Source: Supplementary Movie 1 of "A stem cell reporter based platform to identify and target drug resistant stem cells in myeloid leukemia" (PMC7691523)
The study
The authors use mouse models of aggressive myeloid leukemia, including blast crisis chronic myeloid leukemia (bcCML) driven by BCR-ABL and NUP98-HOXA9, and a knock-in GFP reporter for the stem cell gene Musashi 2 (Msi2). They study leukemia cell growth, response to treatment and behaviour in the bone marrow.

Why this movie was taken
It looks at established bcCML inside its host tissue, before a screen of cell surface proteins. Live confocal imaging through the exposed skull bone (calvarium) of an anaesthetised mouse; one panel, no drug treatment mentioned. Green: transplanted bcCML cells with GFP. The movie caption calls them Msi2 reporter cells, but the matching figure legend says actin-GFP, lineage-negative cells, so what GFP reports is unsure. Red: dsRed in the recipient mouse's own cells (actin-dsRed). The printed clock runs from 20:00:12 to 00:00:54, about 4 h, in 360 frames (about 40 s apart if evenly spaced). No scale is given.

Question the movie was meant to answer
How do leukemia cells behave over several hours relative to the surrounding host cells in the marrow?

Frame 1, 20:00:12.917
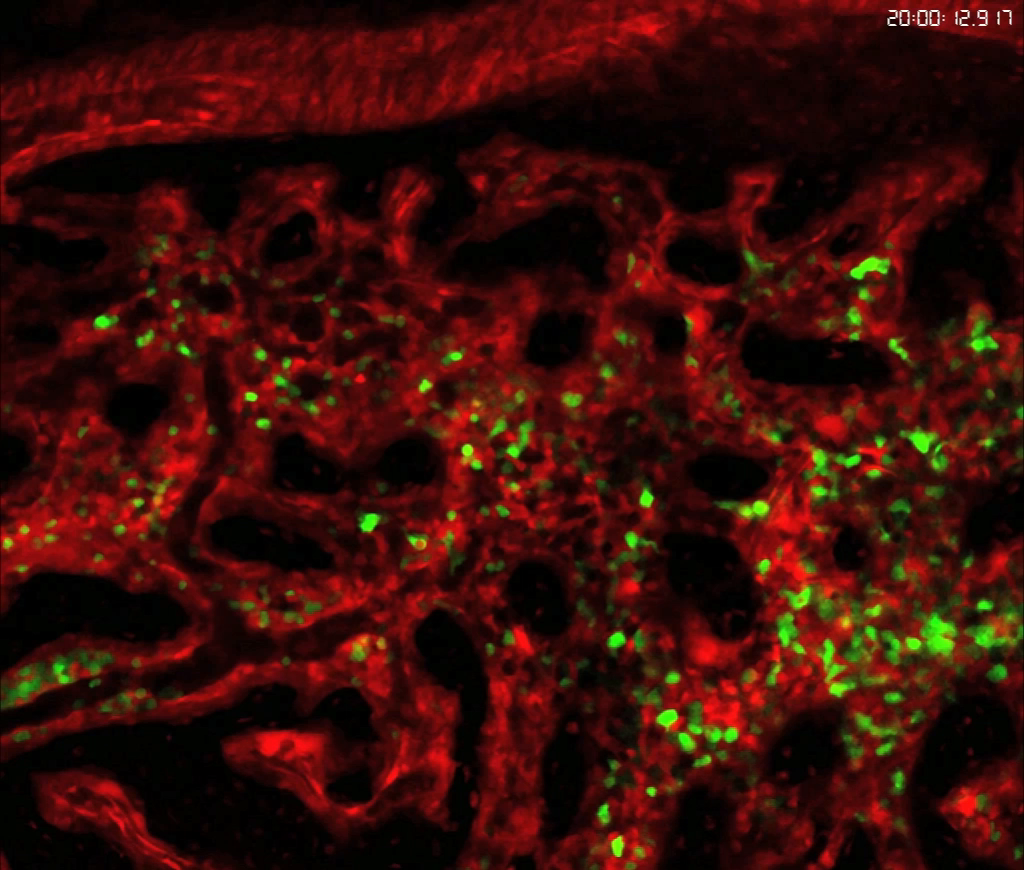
This is living marrow inside the skull bone of a mouse with established bcCML. Normally, the marrow houses blood-forming cells among stromal cells and thin-walled sinusoids, through which mature cells leave for the circulation. In bcCML, BCR-ABL supplies constant growth signalling while NUP98-HOXA9 holds cells in an immature state, so blasts accumulate and compete for this space. Host cells carry dsRed and transplanted leukemia cells carry GFP. Because GFP may be driven by actin or Msi2, I read it as identity, and brightness differences may reflect depth as much as expression.

The leukemia has already spread through the marrow, but unevenly: blasts crowd into dense patches in one region and lie singly or in small groups elsewhere. They are interleaved with many dsRed cells, so host tissue has not been replaced here. Most blasts are rounded, but some are elongated or angular, which could mean crawling or squeezing between neighbours; one frame cannot say. The unlabelled islands, edged by host cells and sometimes faintly speckled, are probably bone, though some could be vessel lumens or fat cells. The striated host band along one margin may be a large vessel wall or fibrous tissue. The next four hours should show whether blasts stay anchored or move among host cells.

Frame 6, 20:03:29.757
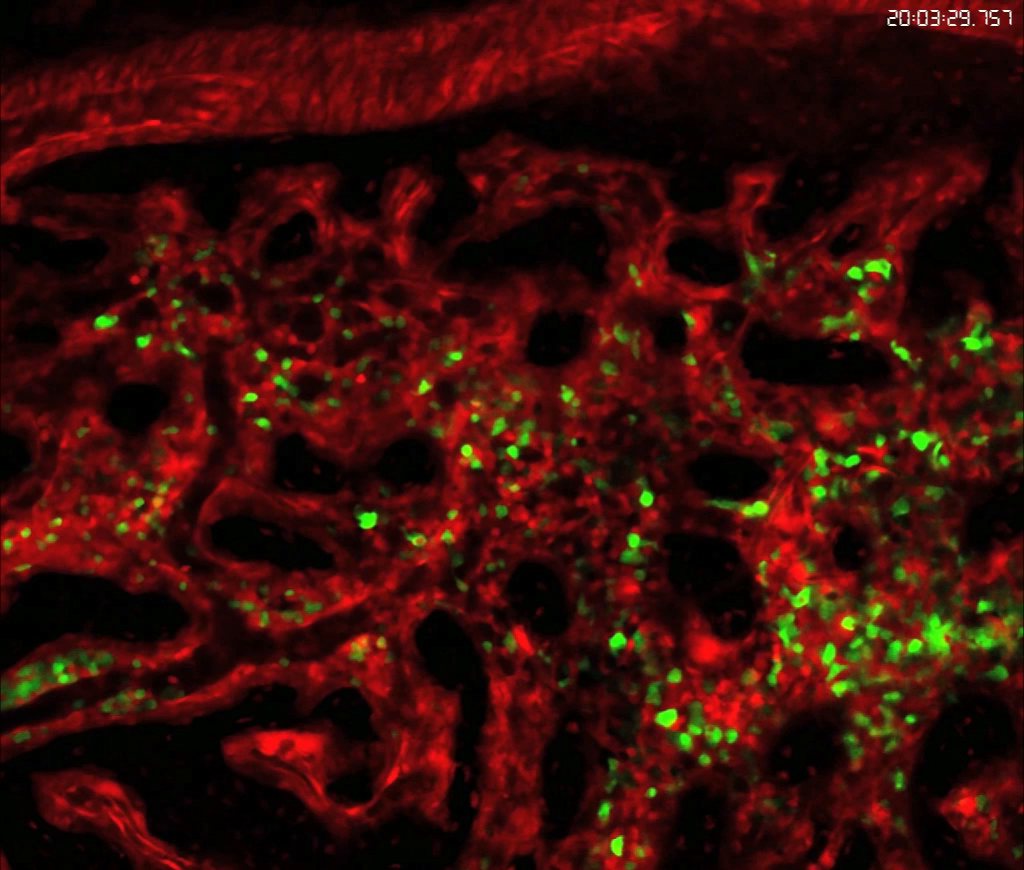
Most blasts are holding their places among the host cells, but some are reshaping on the spot. Over about three minutes, nearly all recognisable bright cells, crowded or isolated, stay within about a cell width of where they began. Those filling the narrow host-lined channel also persist, so they are lodged there rather than carried by blood. Such retention would fit adhesion to stroma or confinement by packing, though slow crawling could still emerge.

Near the upper marrow edge, what looked like one elongated blast mass now resolves into two bodies. Neighbours moving apart, or a change in focal depth, explains this more readily than division, as no mitotic rounding is evident. In the dense patch, one body with overlapping dsRed and GFP becomes brighter and more GFP-dominated, probably a blast shifting in depth beside a host cell; engulfment by a host phagocyte is possible but unproven. Fixed dsRed specks within the dark islands favour bone containing osteocytes.

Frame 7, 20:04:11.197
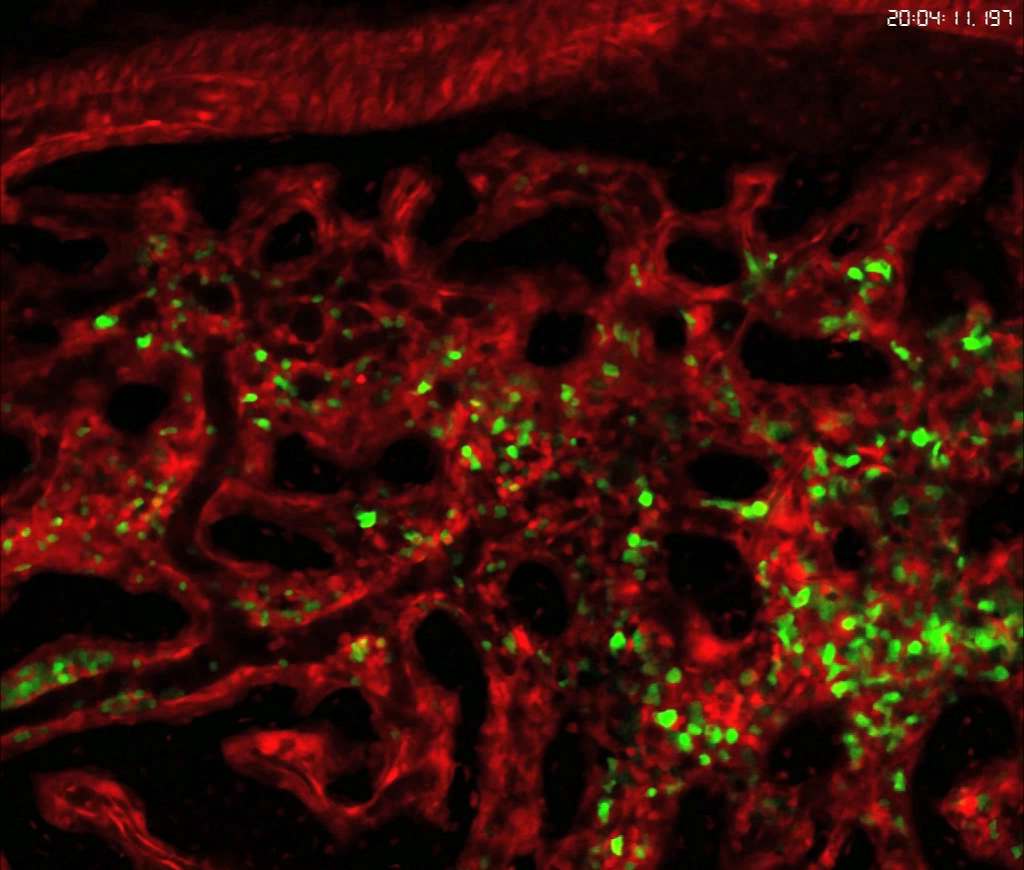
The leukemia cells remain in place over these 41 seconds, while signals from neighbouring host cells change. The isolated bright blast near the centre-left bone islands keeps its position with only a slight outline change, and the groups beside the dim branching channel also persist. Such stability continues to fit retention by adhesion or packing.

Just beside that blast, small dsRed bodies become visible in previously darker space, and others appear in or along the channel. Host dsRed dims slightly across most of the marrow at the same moment, while GFP strengthens in the dense patch, so a small step in focal depth is the likelier explanation for much of this. A few bodies within the channel could still be host blood cells passing or pausing. The nearby ring of GFP around a dsRed centre loses definition, which suggests changing overlap between neighbours and gives no further support to engulfment.

The channel's edges are clearer and its branches connect, so it is probably a vessel. The packed blasts I placed inside a channel may instead occupy a marrow strip alongside it.

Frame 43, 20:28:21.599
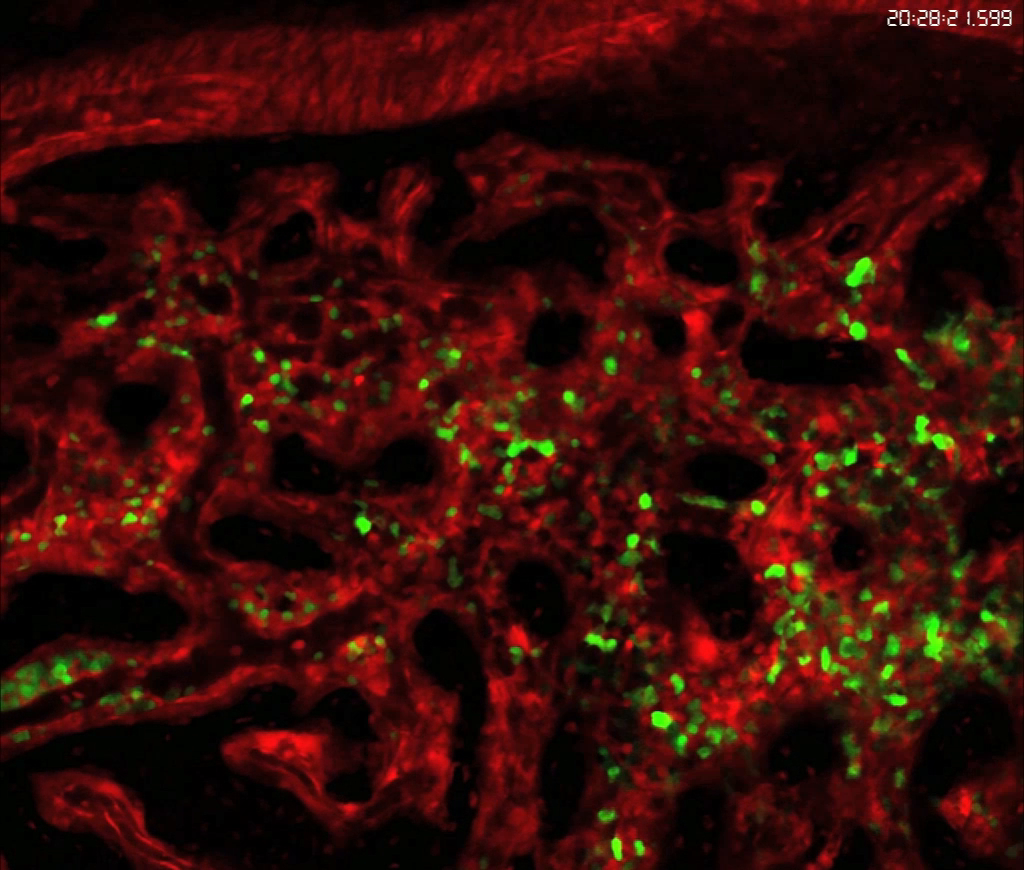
Leukemia cells in the dense patch are now clearly changing neighbours, so the patch is a shifting population rather than a fixed mass. Over 24 minutes its blasts round up, stretch and bend, and the brightest cluster loosens, while the bone islands hold still, ruling out tissue drift as the main cause. This suggests actin-driven crawling through gaps between host cells, although some blasts may simply leave the focal plane, as the blurring near the far marrow edge suggests. In the central marrow, scattered blasts come to lie in a short chain, with no sign of division.

Other blasts barely move: the isolated cell beside the bone and the packed strip along the vessel stay put. Beneath a small bone island, an apparent long-tailed blast resolves into a rounded body and a separate thin one, probably two cells. My earlier retention reading therefore fits only some blasts; local adhesion or crowding may decide which ones move.

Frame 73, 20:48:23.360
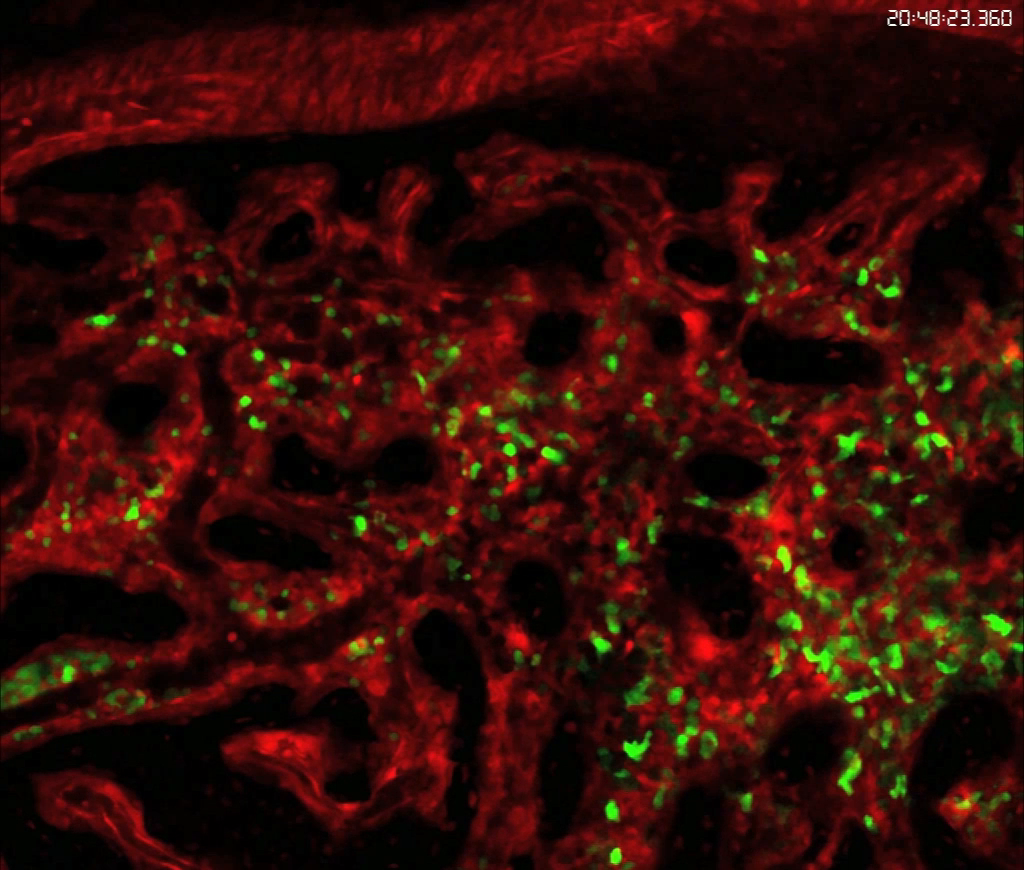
Blasts in the dense patch are now changing shape as well as place. Many that were rounded become angular, hooked or branched, most obviously in the second half of these 20 minutes. This suggests actin-driven protrusions and squeezing through gaps, as in other crawling blood cells. Beside the large central bone island, a broad cluster rearranges into elongated blasts lined up along the dsRed-rich host tissue, which may guide or confine them. Between two lower bone islands, another blast stretches along the marrow strip.

Near the upper marrow edge, the large bright mass breaks up into smaller, curved bodies. Separation or a depth change explains this better than division. At the far marrow edge, dsRed tissue replaces blurred GFP, so some local change is probably focal.

The bone islands, the isolated blast beside them and the packed vessel-side strip barely shift, so movement remains local. The thin blast beneath the small bone island persists as its rounded neighbour fades, supporting two separate cells.

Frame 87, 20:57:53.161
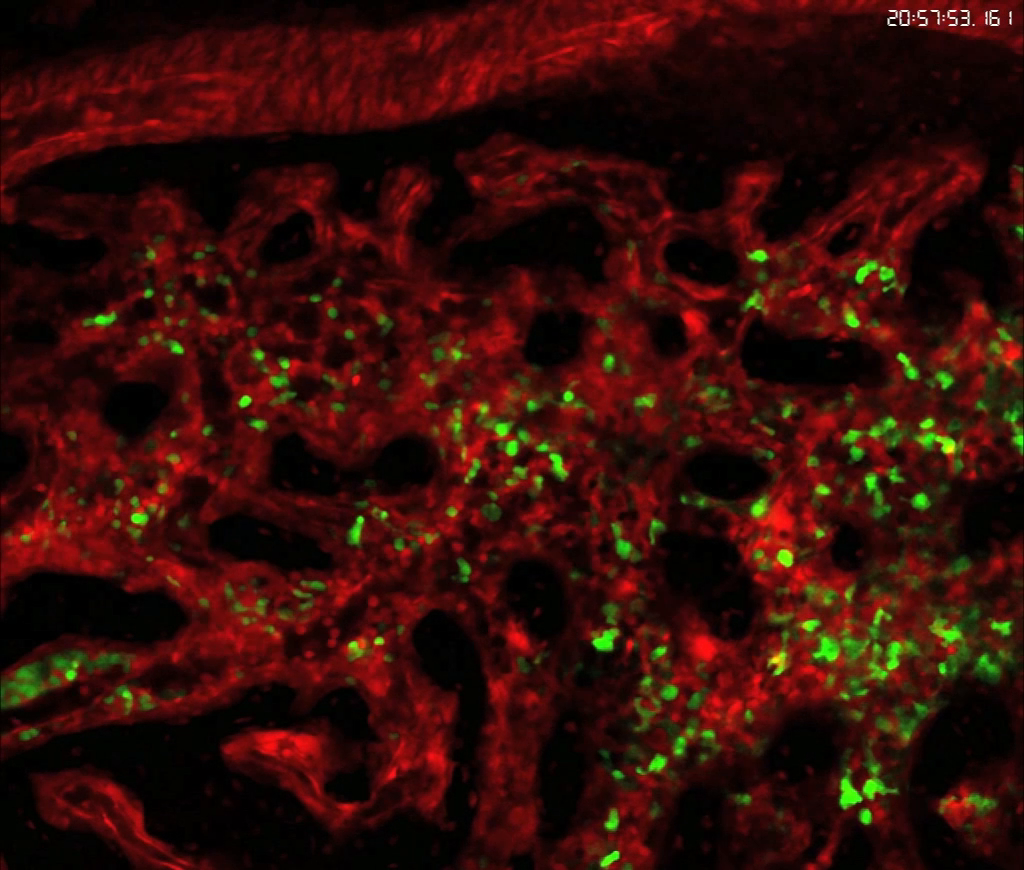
The blasts keep crawling locally, and some now go from stretched to compact within minutes. Between the two lower bone islands, a hooked blast contracts into a bulky body and ends in a tight group with its neighbours; the long blast farther along the marrow passes through a thin, bent form before becoming compact. This fits actin-driven extension and retraction. Beside the central bone island, the upper blast of the aligned chain rounds up and stays while those below disperse or fade, so that alignment was temporary. Rounding can precede mitosis, but no division is visible.

Beneath the small bone island, the rounded blast brightens again as its thin neighbour dims, so its earlier fading was probably a depth change.

The dark branching vessel gradually gives way to dsRed tissue, mainly in the later minutes, and thin, parallel blasts appear beside it. The vessel may have narrowed, but a small focal shift is likelier, given the steady bone outlines and broad change in nearby marrow texture. The packed vessel-side strip still holds.

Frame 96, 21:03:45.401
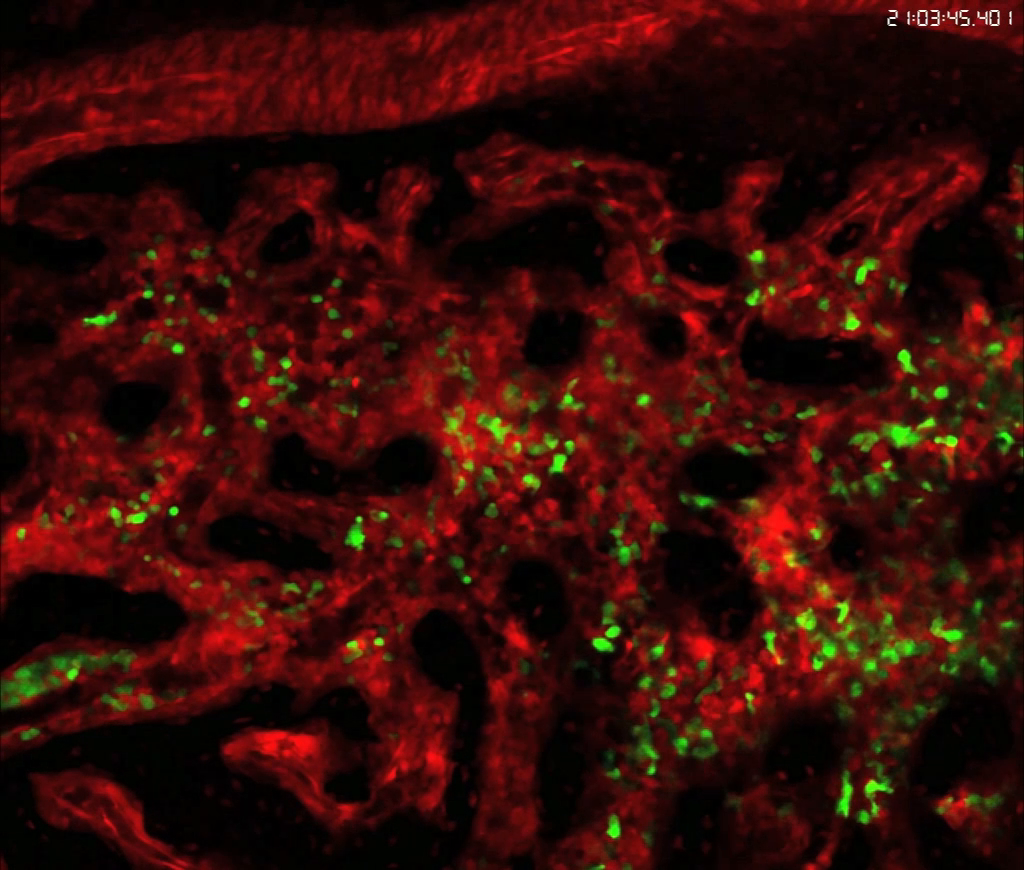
The blasts are still remodelling their shape within minutes, and compaction proves reversible. Between the two lower bone islands, the tight group opens, mostly in the second half of these six minutes, as its bulky body becomes a narrow upright blast with bent neighbours beside it. This fits repeated actin-driven extension and contraction with little net travel. Left of the largest central bone island, a lobed bright body resolves into two compact ones. These are neighbours coming apart rather than a division, because two distinct blasts already lay in contact there some fifteen minutes ago.

Beneath the small bone island, the thin blast brightens and hugs the bone edge while its rounded neighbour fades, reversing their last change. Nearby, a round blast within the dsRed-bright host patch narrows and dims, perhaps slipping beneath host cells.

Host dsRed also strengthens there and in the central marrow, around steady bone, so a small depth change probably contributes. The isolated blast and the vessel-side strip remain in place.

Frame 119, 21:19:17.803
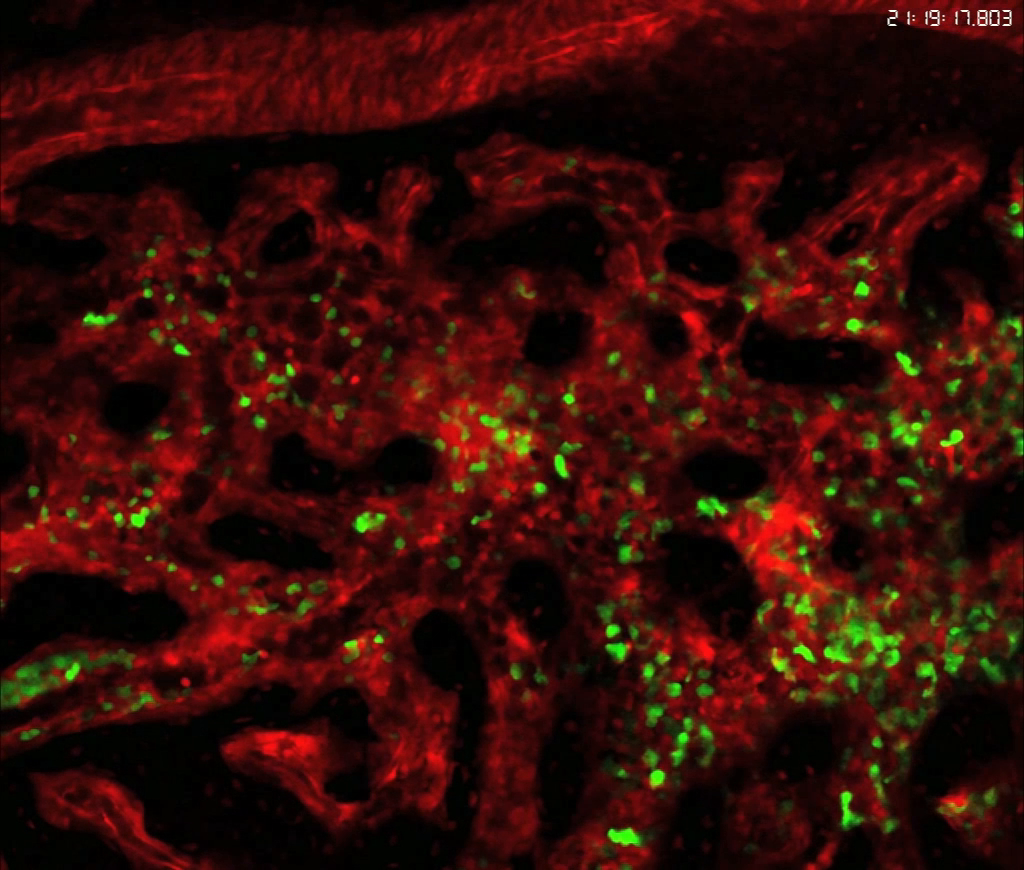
The blasts are crawling and reshaping at different rates, with the fastest changes at the dense patch's border with host-rich marrow. There, two slender blasts stretch over the first few minutes; the lower seems to shift toward its neighbour before both become hard to follow as distinct long cells. Their dsRed-overlapping ends suggest that they squeeze along host cells, though overlap in depth could look the same. The patch's core looks tighter by the end, probably through local gathering as well as slight refocusing.

Between the two lower bone islands, the bright group gradually thins to one forked blast, which fits dispersal or depth loss. The blast hugging the small bone island alternates between stretched and compact, ending lobed without leaving. The isolated blast beside the centre-left bone also turns broad and shifts slightly after about ten minutes, so I was wrong to treat it as simply immobile. The vessel-side strip still holds, and the recent pair left of the central bone gives no clear evidence of division.

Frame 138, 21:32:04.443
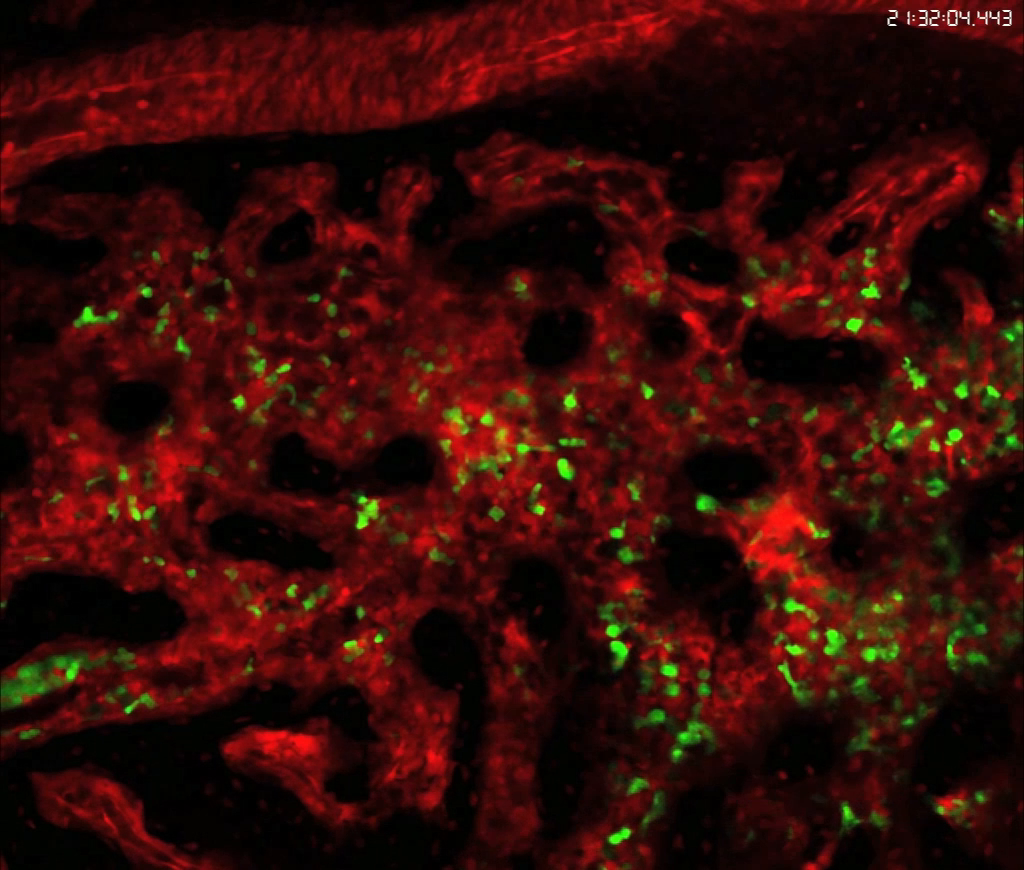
The dense patch loosens again, so its earlier gathering was temporary. Over the first seven minutes or so its core opens from a merged mass into a row of separate, mostly rounded blasts, which later dim, probably through dispersal plus some loss of focus. At its border with host-rich marrow, one blast elongates, becomes lobed and branched, then ends slender and bent close to where it began. This suggests that it repeatedly extends and withdraws actin-driven protrusions, probing gaps without going far.

The blast hugging the small bone island stretches, appears as an open loop with a dark centre for several minutes, then ends compact. It may have curved around an unlabelled space or cell; two touching blasts are also possible, and nothing shows division.

GFP also appears for the first time within the striated host band: one cell shows for a single frame in its dark slit, and another rests faintly on the slit's edge for several minutes. If the slit is a vessel, leukemia cells are now in or against it. Bone outlines and the vessel-side strip hold.

